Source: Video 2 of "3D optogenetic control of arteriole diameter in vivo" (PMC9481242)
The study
The authors express the red-shifted excitatory opsin ReaChR in the mural cells (smooth muscle cells and pericytes) of mouse brain vessels, using PDGFRβ-Cre × floxed ReaChR-mCitrine mice. They stimulate these cells with light while imaging the vessels through a cranial window over visual cortex by two-photon microscopy.

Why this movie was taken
It is part of the tests of single-photon, full-field stimulation, here applied to a vessel below the brain surface. The single grey-scale panel is a plane 100 µm deep, containing a penetrating arteriole. The signal is a fluorescent dextran in the blood (FITC or Texas Red; not stated for this movie), so bright areas are vessel lumens. A 594 nm LED gives one train of 5 pulses, 100 ms each with 100 ms between. Detectors are shuttered during the light, so the image darkens briefly then. The field is 378 × 378 µm. Images were usually taken at 3.75 frames per second; the video plays at 4× real time. No clock is printed.

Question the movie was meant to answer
Does vessel diameter at this depth change after the light train, in which vessels, and with what time course?

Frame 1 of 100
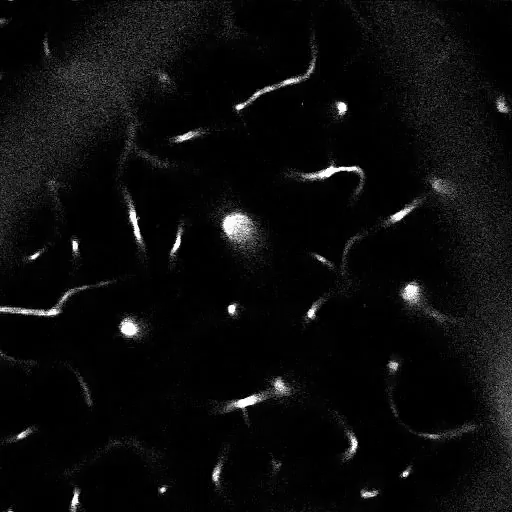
This plane, 100 µm down in mouse visual cortex, cuts through the network that carries blood from the pial surface into the tissue. Dextran fills the plasma, so we see lumens; the vessel walls and their mural cells are not visible. Penetrating arterioles dive almost vertically and appear as round sections, as do ascending venules, while capillaries run through the plane as thin segments about 4-5 µm wide. The widest round profile, about 20 µm across with a dim skirt suggesting a slanted course, is probably the penetrating arteriole, though lumen dye alone cannot exclude a venule. Two other round vessels are each about 12 µm wide, one compact and one with a side tail, and their type is open.

Arterioles are known to be wrapped in rings of smooth muscle whose partial contraction sets resting tone; capillaries farther downstream carry pericytes that contract more slowly and more subtly (PMC10280497). Here both types should express ReaChR. Light should open this cation channel, depolarise the cells, admit calcium through voltage-gated channels and drive actomyosin contraction. The test is whether surface light reaches enough opsin at this depth to narrow the lumen, and whether arteriole, capillaries and venules respond differently.

For now, the widest vessel is open and evenly filled, and the capillaries are perfused. One frame gives a reference calibre, not proof of a stable baseline.

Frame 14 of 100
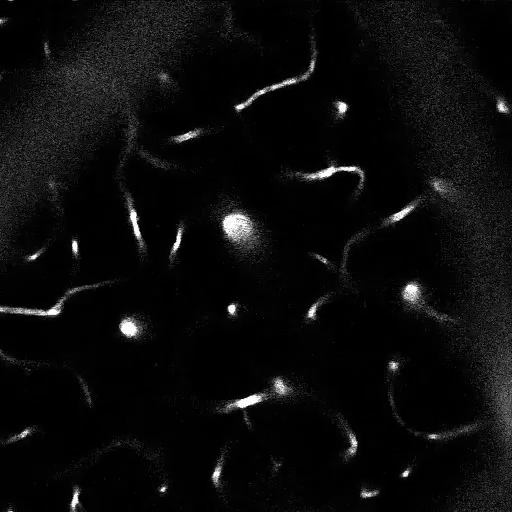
The vessels are holding their resting calibre. The presumed penetrating arteriole stays round and about 20 µm wide, with the same slanted skirt, and the smaller round vessels and capillaries keep their widths and paths. No darkening marks the light train, so this still looks like baseline, and the smooth muscle is probably holding steady tone, its partial contraction balancing the blood pressure that distends the wall.

The interval is about 3.5 s at the usual image rate, or 1.7 s if images came twice as fast; no clock is printed. That extends the single reference calibre into a short stable baseline, but slow vasomotion, known in cortical arterioles at around 0.1 Hz, would need roughly 10 s for one cycle and is not excluded.

Some faint capillary stretches gain or lose a little brightness without changing course, probably from passing red cells, which exclude the dye, or slight focal movement; this is not evidence of pericyte contraction.

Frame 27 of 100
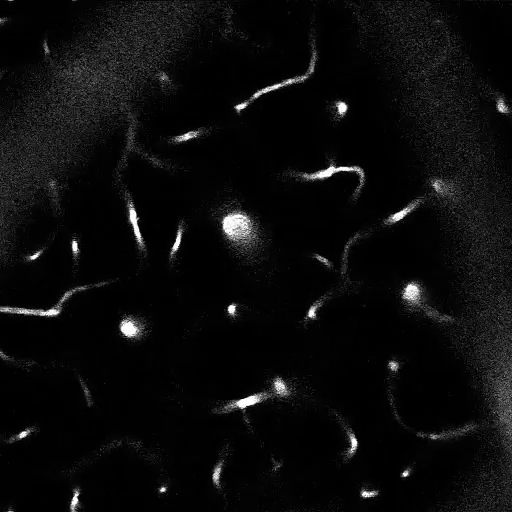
The vessels are still at rest: the presumed penetrating arteriole keeps its calibre, varying by only about 0.3 µm between images, and the smaller round vessels and perfused capillaries keep theirs. The mural cells therefore show no net contraction or relaxation that the lumen dye can detect.

The shutter darkening is still absent, so the opsin has probably not yet been driven. The two-photon scanning itself, which could in principle excite ReaChR, is also not causing any progressive narrowing here.

The baseline now spans about 7 s at the usual image rate, or 3.5 s if images came twice as fast. On the faster clock it covers only a third of a 0.1 Hz vasomotion cycle, so spontaneous oscillation cannot be set aside. Capillary brightness still flickers without lasting change, consistent with passing red cells.

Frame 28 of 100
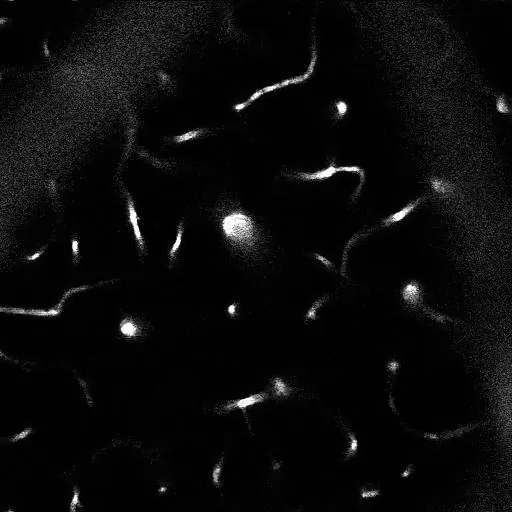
The arteriole has not yet responded. Its lumen keeps the same width, round section and slanted skirt, so its smooth muscle has not shortened enough to narrow it. The smaller round vessels and the capillaries also keep their calibre and course.

What changes is brightness, and only in the part of the plane scanned last: from just below the arteriole onward, vessels lose about a quarter of their signal and the haze dims with them, while the arteriole and everything scanned before it stay at full signal. Because the loss begins along one scan line, crosses all vessel types and pulls no outline inward, it is probably the shutter closing partway through this image as the light train begins, not constriction or loss of plasma. The arteriole's calibre can therefore still be trusted here.

If the train has started, ReaChR would be depolarising the mural cells now, while the calcium rise and actomyosin shortening that follow take longer, so an unchanged lumen at this moment would not mean that the light failed to reach this depth.

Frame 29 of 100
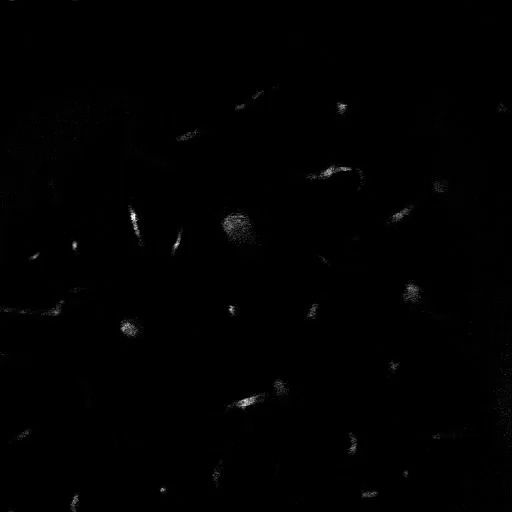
The mural cells are probably being driven now. Every vessel and the surrounding haze dim sharply at once, as expected when the detectors are shuttered during the 594 nm pulses, and this supports the earlier reading of the slight dip as the start of the train. ReaChR would be passing cations and depolarising the smooth muscle and pericytes. Because this opsin is known to close slowly, the depolarisation probably carries partly across the 100 ms gaps.

The presumed penetrating arteriole has not measurably narrowed: its dimmed section stays round, in the same place and about as wide, with part of the slanted skirt still visible. Calcium entry and actomyosin shortening therefore have not yet changed its calibre, a plausible lag this early in the train.

The fainter capillaries vanish or break up because their signal falls below detection, so neither pericyte constriction nor emptying can be inferred. Calibre can be judged reliably only once full signal returns.

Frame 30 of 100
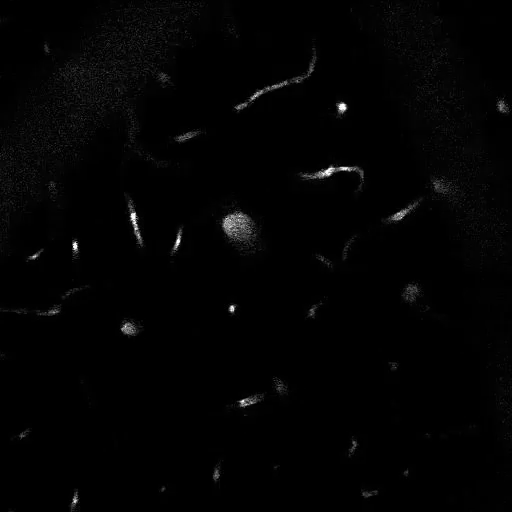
The arteriole is still open, although its smooth muscle has probably been receiving light for a quarter to half a second, depending on the image rate. Where signal has returned, the presumed penetrating arteriole keeps its round section, position and slanted skirt, and allowing for the remaining dimming its width is still about 20 µm. Any ReaChR-driven calcium rise has therefore not yet become measurable shortening, which fits the lag from depolarisation to actomyosin force in smooth muscle.

The capillaries above the arteriole reappear along their former paths, one as a continuous plasma-filled segment. This supports the earlier view that they faded through lost detection, not through emptying or pericyte closure.

Recovery is uneven: signal is back to nearly half around the arteriole, but vessels farther down the field remain as dim as before, probably because the shutter was closed again for part of the scan. The train is probably still running, so this is not yet a post-stimulus measurement, and calibre in the dim vessels cannot be judged.

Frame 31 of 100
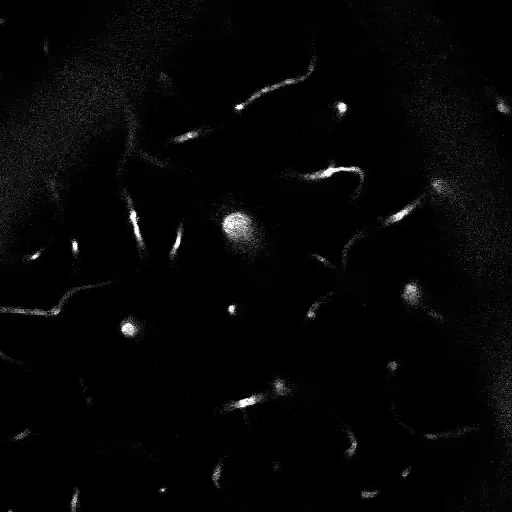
The mural cells are probably still between pulses of light, and the presumed penetrating arteriole is still open. Signal is brighter than in the last two images but not restored: vessels around the arteriole reach about three quarters of their resting brightness and those farther down only about half, so the shutter was closed during part of this scan too. The train has therefore probably not ended.

The arteriole's sharply filled core may look more compact, but allowing for the lost signal its width is within about 0.3 µm of rest, so smooth muscle shortening is not yet evident. Depolarisation and calcium entry may be building behind this unchanged calibre, and because ReaChR closes slowly, each gap in the light probably does not fully repolarise the cells.

The capillaries that had faded farther down the field are partly filled again along their former paths, which fits lost detection, not lost plasma. Neither they nor the smaller round vessels show clear narrowing, so pericytes have not visibly contracted.

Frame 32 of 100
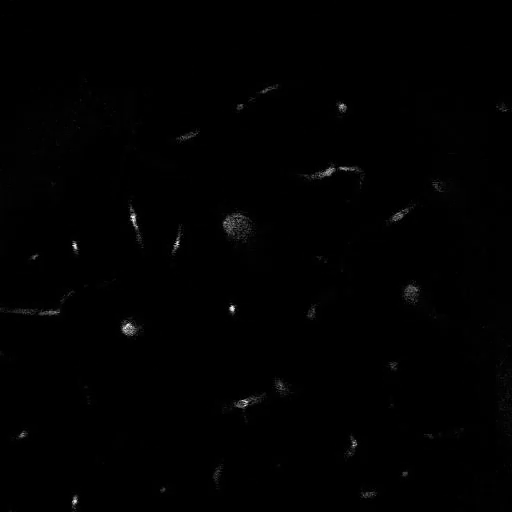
The mural cells are being driven again: every vessel and the haze have dimmed together, as expected when further light pulses shutter the detectors. This deepest dimming comes three images after the first. If that interval holds two of the 200 ms pulse cycles, images are about 133 ms apart, or 7.5 per second, and about half a second has passed since the light began.

The presumed penetrating arteriole has not measurably narrowed. Its dim core is still round, in place and, allowing for the lost signal, about 20 µm wide. Smooth muscle calcium may be rising, but any force has not visibly overcome the pressure distending the wall.

The faint capillaries drop out while the brighter ones keep their course. A narrow dark break crosses one capillary near its branch, probably a passing red cell or shutter-related signal loss; one such gap is not evidence of pericyte constriction.

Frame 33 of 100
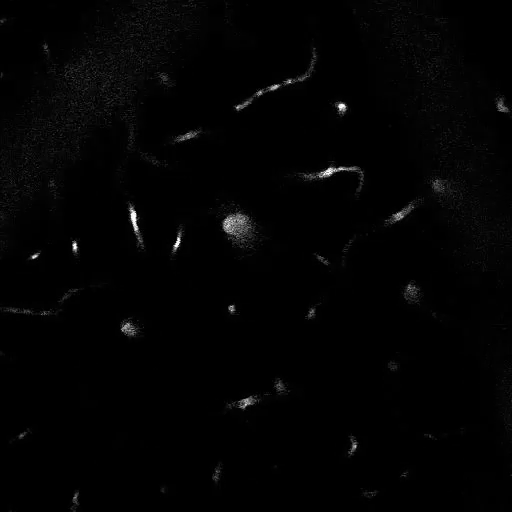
The presumed penetrating arteriole is probably starting to constrict, about 0.7 s after the light began at 7.5 frames per second. Allowing for the lost signal, its core is about 18.5 µm wide against 20 at rest, and the small round vessel above it and the 12 µm round vessels do not narrow under the same dimming. Smooth muscle shortening that lags depolarisation by more than half a second would fit calcium entry followed by actomyosin activation; in other work, optogenetic constriction of cortical arterioles has begun within a second (PMC10280497). One dim image cannot settle it, because partial signal makes edges less certain.

The capillary above the arteriole is again continuous plasma along its course, with a beaded fill probably caused by red cells excluding dye. The dark break in the branched capillary has closed within one frame, which fits a passing red cell or lost signal and argues against sustained pericyte constriction there.

Vessels farther down the field remain dim because the shutter still covers part of the scan, so the train is probably still running.

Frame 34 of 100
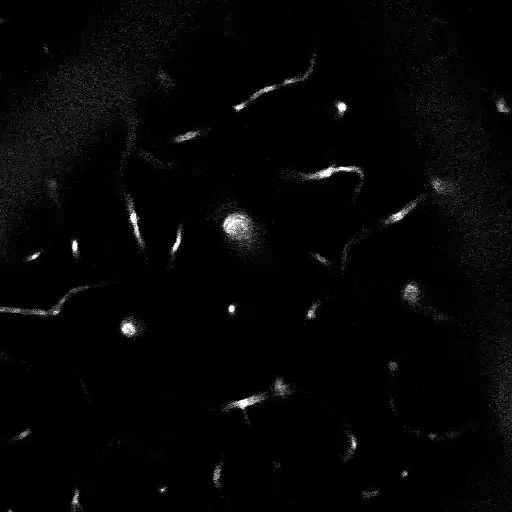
The light train is probably still running, and the presumed penetrating arteriole looks slightly constricted. Signal is back to only about two thirds around the arteriole and less than half farther down the field, the same partial recovery seen three images earlier, so another pulse may follow. Compared with that equally dimmed image, the arteriole's core is about 1 µm narrower, near 18.8 µm against 20 at rest, about 0.8 s after the light began. That makes two successive images with a smaller lumen, as expected if smooth muscle has begun to shorten, though the change is still only a few times the image-to-image variation.

The kinked capillary near the compact round vessel is again a continuous plasma column, and the smaller round vessels and branched capillary farther down the field are filled along their former paths. Their earlier fading was thus lost detection, and no pericyte-driven narrowing or closure is evident.

The arteriole thus appears to be responding first, while the 12 µm round vessels keep their calibre.

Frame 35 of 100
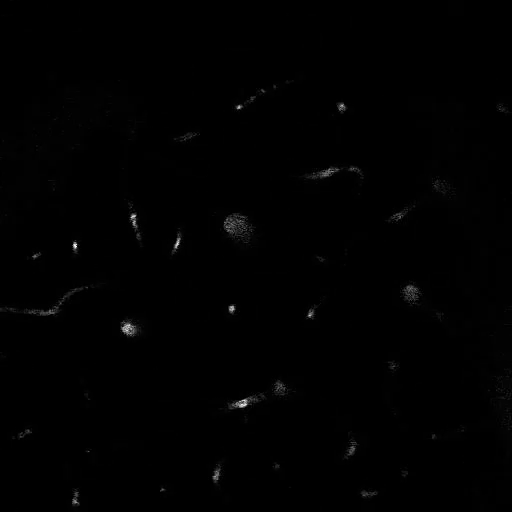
The mural cells are still being driven: the whole plane has dimmed again, haze included, as in the earlier pulses. The deepest dimming recurs every three frames. Two 200 ms pulse cycles in three frames make the frames about 133 ms apart, twice as fast as usual, so about 0.9 s has passed since the light began, almost exactly one full five-pulse train. The baseline before it was then about 3.5 s, too brief to exclude slow vasomotion.

The presumed penetrating arteriole remains slightly narrower than at rest. Allowing for the lost signal its dim core is about 19 µm wide, against just over 20 in the earlier equally dim images, although edges are least certain at this signal level. Smooth muscle shortening is probably under way, with calcium still entering while ReaChR is open.

The upper capillary's broken, dotted fill reflects lost signal, not pericyte closure.

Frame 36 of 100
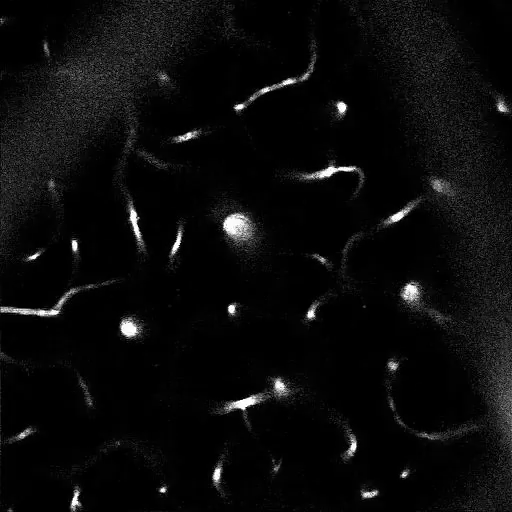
The presumed penetrating arteriole is constricting. Full signal has returned about 1.1 s after the light began, and in this first clean image the core is about 18 µm wide, roughly a tenth narrower than its 20 µm rest and well beyond the 0.3 µm variation of the baseline. The dim skirt beside it has weakened too. ReaChR-driven depolarisation and calcium entry have probably made the smooth muscle shorten already during the train, and ReaChR's slow closure, measured elsewhere at roughly 0.1-0.2 s (PMC5067533), adds little delay compared with the muscle itself.

The two 12 µm round vessels are unchanged, so the early narrowing is confined to the widest vessel and is not a general loss of signal.

The thin, looping capillaries beside the arteriole and farther down the field are filled again along their former paths. They return all at once, within a single frame, which fits restored detection rather than reopening after pericyte constriction.

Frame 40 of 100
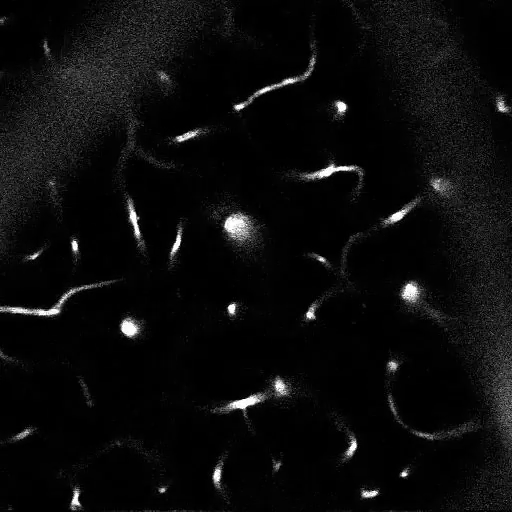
The light train has ended, and the presumed penetrating arteriole keeps constricting after it. Its core shrinks in small steps over these four frames, from about 18.3 to 17.3 µm, so it is now about 14% below rest roughly 1.6 s after the light began. No dimming has recurred: it spanned about seven frames, or 1 s at 7.5 frames per second, which matches one train of five pulses.

Because narrowing continues when the opsin should already be closed, the smooth muscle is probably still building force from calcium that entered during the train. A steady shrinkage of the core at an unmoved position is harder to explain by noise, though a change of depth along a slanted vessel could contribute.

The compact 12 µm vessel is at the lower edge of its baseline range, and the tailed one is unchanged. Capillaries keep their calibre, with only flickering plasma fill, so pericyte contraction is not evident.

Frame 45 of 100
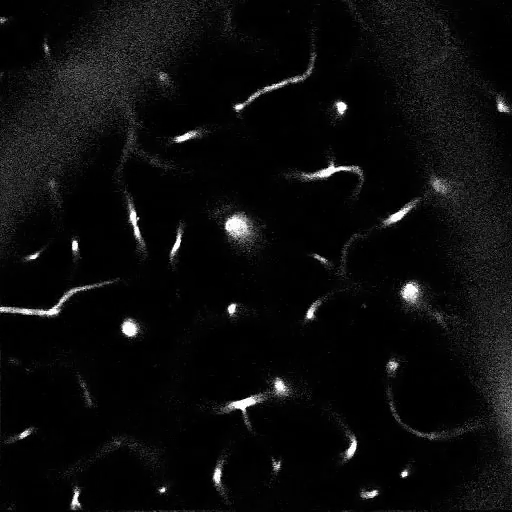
The presumed penetrating arteriole is clearly constricted and still tightening, about 2.3 s after the light began. Its filled core is rounder and about 16.6 µm wide, 17% below rest, and the slanted skirt on its far side has faded to less than half. Smooth muscle shortening would draw the lumen in this way, and calcium left by the train is probably still sustaining actomyosin force.

The response is no longer confined to this vessel. The compact round vessel has narrowed from 12.5 to about 11.5 µm, also beyond its baseline variation, and its faint skirt is fading. It is therefore probably another arteriole or a contractile branch whose mural cells respond a little later. The tailed round vessel does not narrow, so light and signal changes do not explain the other two, although a small change of depth could.

Several thin capillaries fade or brighten without narrowing, probably through passing red cells or slight focal movement, so pericyte contraction is still not evident.

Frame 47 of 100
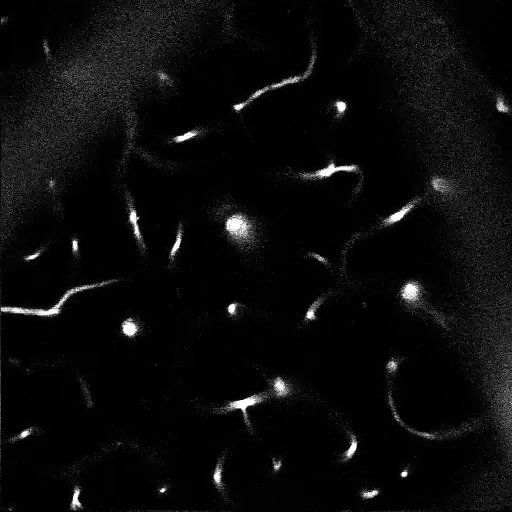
Both responding vessels are still constricting, about 2.5 s after the light began. The presumed penetrating arteriole's core is down to about 16 µm, a fifth narrower than at rest, and the compact round vessel is down to about 11 µm, an eighth narrower. Smooth muscle, and perhaps contractile pericytes around the smaller vessel, are probably still developing force from calcium admitted during the train. The tailed round vessel has not narrowed, so the effect is selective.

The tissue may also have moved slightly in depth. A faint thin capillary shows below the end of the upper capillary and the side branch of the lower capillary is brighter, while part of the branched capillary near the arteriole is dimmer. A slanted vessel's core would change with such movement, but vessels hold their positions in the plane to a fraction of a micrometre. Volume changes in constricting vessels above could themselves move the tissue, but that is a guess.

The bright capillaries keep their width and course, giving no sign of pericyte contraction.

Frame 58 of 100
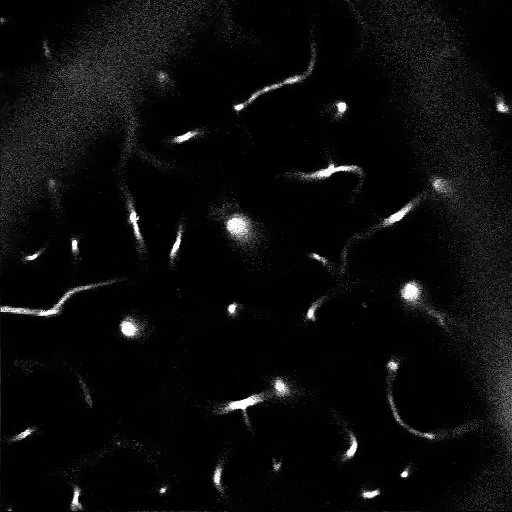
Constriction reaches its peak in this interval. The presumed penetrating arteriole's core shrinks to about 15 µm, a quarter below rest, and stays there from roughly 3 to 4 s after the light began, just over 15 µm now. That plateau suggests that wall force and blood pressure balance while calcium is still raised in the smooth muscle.

The compact round vessel behaves differently. It is narrowest at about 10.5 µm, a sixth below rest, near 3.1 s, then widens to about 12 µm by 4 s while the arteriole is still held. Its mural cells therefore probably relax sooner, as expected if they received a weaker drive or clear calcium faster. Its skirt fades and returns with its calibre, so a small depth movement could contribute, but it would not readily give the two vessels different timings.

The tailed round vessel is now about 1 µm wider than at rest, a slow change that may be passive distension or a different depth of section. The capillaries keep their paths and calibre, with only fluctuating brightness, so pericyte contraction is still not evident.

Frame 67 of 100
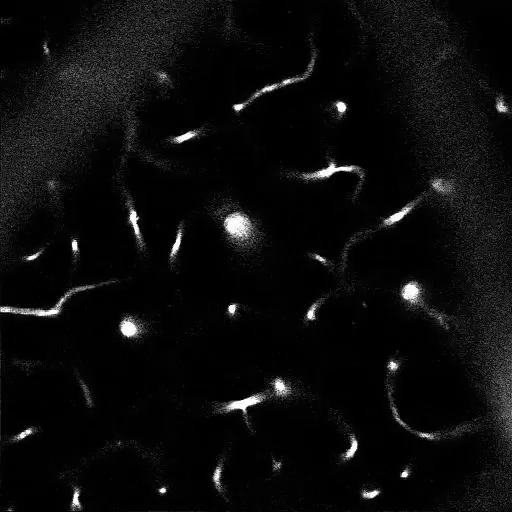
The presumed penetrating arteriole is now reopening, as its smooth muscle probably relaxes. Its core widens from about 15.3 to 18.1 µm in 1.2 s, regaining more than half of the lost calibre by about 5 s after the light began, though it is still a tenth below rest. The slanted skirt becomes only slightly clearer and stays well below its resting brightness.

Underneath, ReaChR and voltage-gated calcium channels would have closed, calcium would be pumped out or back into stores, and myosin phosphatase would be switching off contraction, letting blood pressure re-expand the wall.

The compact round vessel has already returned to its 12.5 µm rest, within about 4.5 s of the light, so it constricted less and recovered first. The tailed round vessel stays about 1 µm wider than at rest. A depth shift alone would have to make one vessel smaller, return another to rest and enlarge a third, so constriction and relaxation explain the pair better.

The capillaries show only changing, beaded plasma fill, with no pericyte contraction evident.

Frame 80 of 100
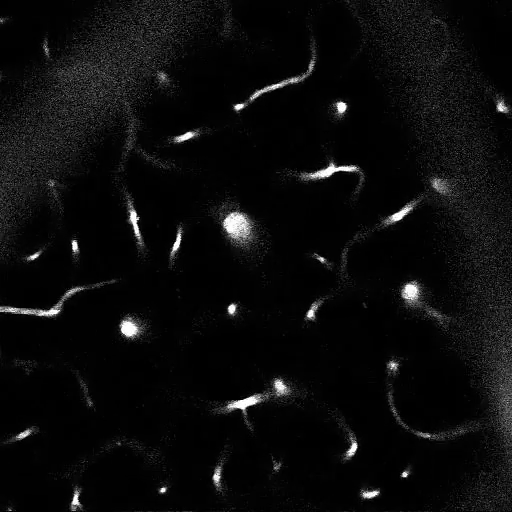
The presumed penetrating arteriole finishes most of its recovery and then levels off. Its core widens only from about 18.1 to 18.8 µm over these 1.7 s and is still about 6% below rest some 7 s after the light began. The fast phase of relaxation is therefore over, and the small remaining deficit could be smooth muscle tone that is slow to fade, with some calcium or phosphorylated myosin left, or a slightly different depth of section, since the slanted skirt also stays dimmer than before the light. There is no overshoot into dilation and no second narrowing.

The compact round vessel holds its resting 12.5 µm. The tailed round vessel, wider than at rest in the last few seconds, is drifting back toward it, so whatever enlarged it is reversing as the arteriole recovers.

The faint side branch and looping capillaries nearer the edge of the field show more or less of their course from image to image, without lasting narrowing, so changing plasma fill or slight focal movement explains them better than pericyte contraction.

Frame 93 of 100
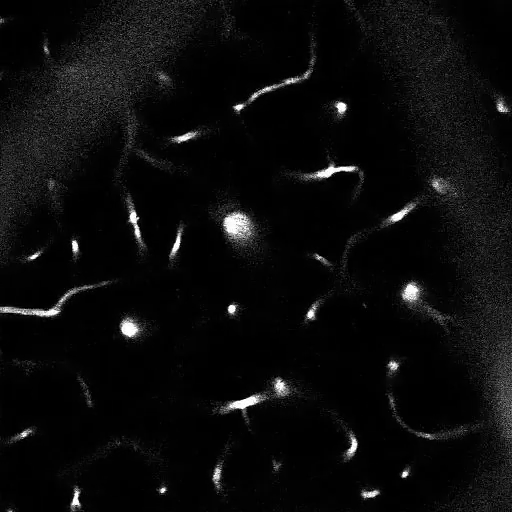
The presumed penetrating arteriole holds a calibre just short of rest. Its core stays near 18.8 µm, about 6% narrower than before the light, some 8.7 s after the train began, and nothing over these 1.7 s exceeds the variation between neighbouring images. Its smooth muscle is therefore probably close to resting tone with a little contraction left, although a slightly different depth of section would look the same.

This steadiness cannot rule out slow vasomotion. One cycle at 0.1 Hz lasts about 10 s, so a second trough after the one seen about 3-4 s after the light would not be due for several more seconds. The better evidence for a light response is that narrowing began within a second of the light and involved two vessels.

The compact round vessel is at its resting width, and the tailed one is back at its own. The capillaries stay perfused along the same paths with only flickering plasma fill, so no delayed pericyte contraction has appeared, though a change of a fraction of a micrometre would be missed here.

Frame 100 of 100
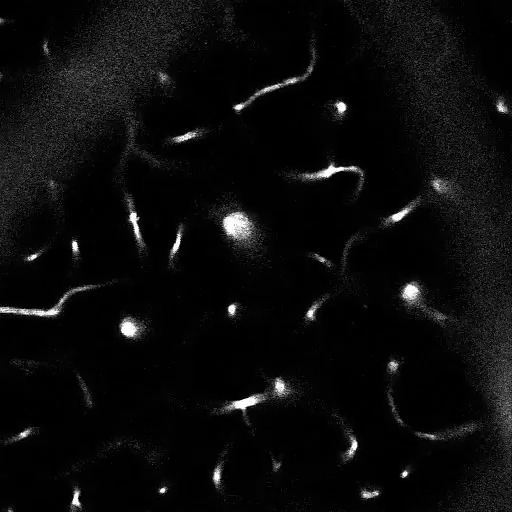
The presumed penetrating arteriole barely changes over this last second. Its core is about 19 µm wide, reaching perhaps 19.5 µm in the final image, 9.6 s after the light began, so its smooth muscle is close to resting tone but full recovery is not quite shown. There is no late second constriction or rebound dilation.

Across the movie, this vessel narrows by about a quarter, starting before the train ends, peaking at 3-4 s and regaining most of its calibre by about 6 s; the compact round vessel narrows by about a sixth and recovers fully by about 4.5 s. That order fits brief ReaChR depolarisation followed by slower contraction and calcium clearance, and it is far larger than the image-to-image variation, but a single train cannot fully exclude depth movement or irregular vasomotion.

The tailed round vessel and the smallest round profiles end at their resting widths. The faint branched capillary and its neighbours only flicker along unchanged paths, probably as red cells pass, so pericyte contraction is not evident, although sub-micrometre changes would be missed.

